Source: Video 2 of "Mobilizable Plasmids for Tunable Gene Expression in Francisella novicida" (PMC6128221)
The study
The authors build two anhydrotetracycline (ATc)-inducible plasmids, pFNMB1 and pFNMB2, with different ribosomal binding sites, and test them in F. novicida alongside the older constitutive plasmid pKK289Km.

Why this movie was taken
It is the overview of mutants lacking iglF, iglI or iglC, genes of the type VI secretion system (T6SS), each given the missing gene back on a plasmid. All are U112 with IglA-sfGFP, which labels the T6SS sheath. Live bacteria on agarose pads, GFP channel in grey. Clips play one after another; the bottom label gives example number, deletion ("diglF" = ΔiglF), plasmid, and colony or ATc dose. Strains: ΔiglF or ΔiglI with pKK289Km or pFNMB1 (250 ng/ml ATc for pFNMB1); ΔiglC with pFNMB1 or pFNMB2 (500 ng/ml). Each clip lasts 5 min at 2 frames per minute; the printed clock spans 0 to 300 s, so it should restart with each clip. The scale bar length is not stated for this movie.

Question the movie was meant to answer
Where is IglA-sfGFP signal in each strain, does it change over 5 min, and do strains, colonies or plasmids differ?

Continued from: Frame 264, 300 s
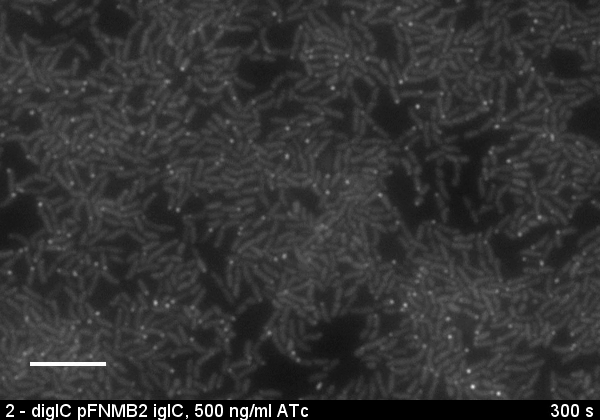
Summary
*F. novicida* builds a contractile T6SS sheath from IglA and IglB around an IglC tube; in earlier work ClpB dismantles it after contraction (PMC5481754). IglA-sfGFP here shows subunits moving between a cytoplasmic pool, rods and foci. Uninduced ΔiglF and ΔiglI bacteria kept IglA essentially diffuse for 300 s. With ATc, a minority cycled: a ΔiglF rod at 30 s lengthened until 150 s, was a compact spot by 240 s and gone by 300 s; a ΔiglI rod at 30 s was a spot by 90 s and gone by 180 s. On pKK289Km, ΔiglF colony 1 cycled, ΔiglI colony 1 stayed diffuse, and colony 2 of both strains held mostly static round foci for 300 s. Uninduced ΔiglC bacteria held mostly static foci. Induced pFNMB1 gave a few sheaths, one elongated at 60 s, compact by 90 s and faded by 210 s. Induced pFNMB2 gave many more, one a rod until 60 s, round at 120 s and gone by 180 s. ClpB's role is inferred.

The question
The movie answers where IglA is and whether strains differ clearly, and how assembly changes only partly. IglA is cytoplasmic in every strain, with added rods and foci that turn over (ΔiglF pKK289Km colony 1; induced ΔiglF and ΔiglI pFNMB1; induced ΔiglC pFNMB2, and rarely pFNMB1) or largely static foci (both colony 2 clones; uninduced ΔiglC). The 0 s frames show these distributions; turnover needs the later frames. Colonies differ sharply on pKK289Km, and induced pFNMB2 outperforms pFNMB1 for iglC. Rescue is partial and variable: the two induced ΔiglI fields differ roughly eighteen-fold in sites that turn over per cell area. Its size is uncertain because induced and uninduced cells are separate populations, display scaling may differ and no wild type is shown.

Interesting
First, colony 2 of both pKK289Km strains shares mostly static IglA clusters absent from uninduced ΔiglF and ΔiglI. A plasmid or strain change, unbalanced expression or failed ClpB recycling could cause this; in earlier work cells lacking ClpB kept contracted sheaths, and formed non-dynamic foci even without a working T6SS (PMC5481754). The difference is clear, its cause a guess. Sequence the clones, blot IglF and IglI, image ClpB, and cure and retransform the plasmids.

Second, uninduced ΔiglC bacteria often cluster IglA, frequently near an end, whereas ΔiglF and ΔiglI leave it dispersed. Without IglC, assembly may stall later, perhaps on a finished baseplate. I am moderately confident of the difference, although cluster abundance varied between populations, but not of the mechanism. Co-image a baseplate marker, and test whether iglF or iglI deletion removes the clusters.

Third, in at least three induced ΔiglI cells a sheath was dismantled by 180 s and a new focus grew at the same place by 240 to 300 s. A cell may reuse one assembly site and its subunits soon after firing. Confidence is moderate: the sites coincide, but cell outlines are not marked and chance reuse of a pole is possible. Image faster with a membrane marker and map repeat assemblies.

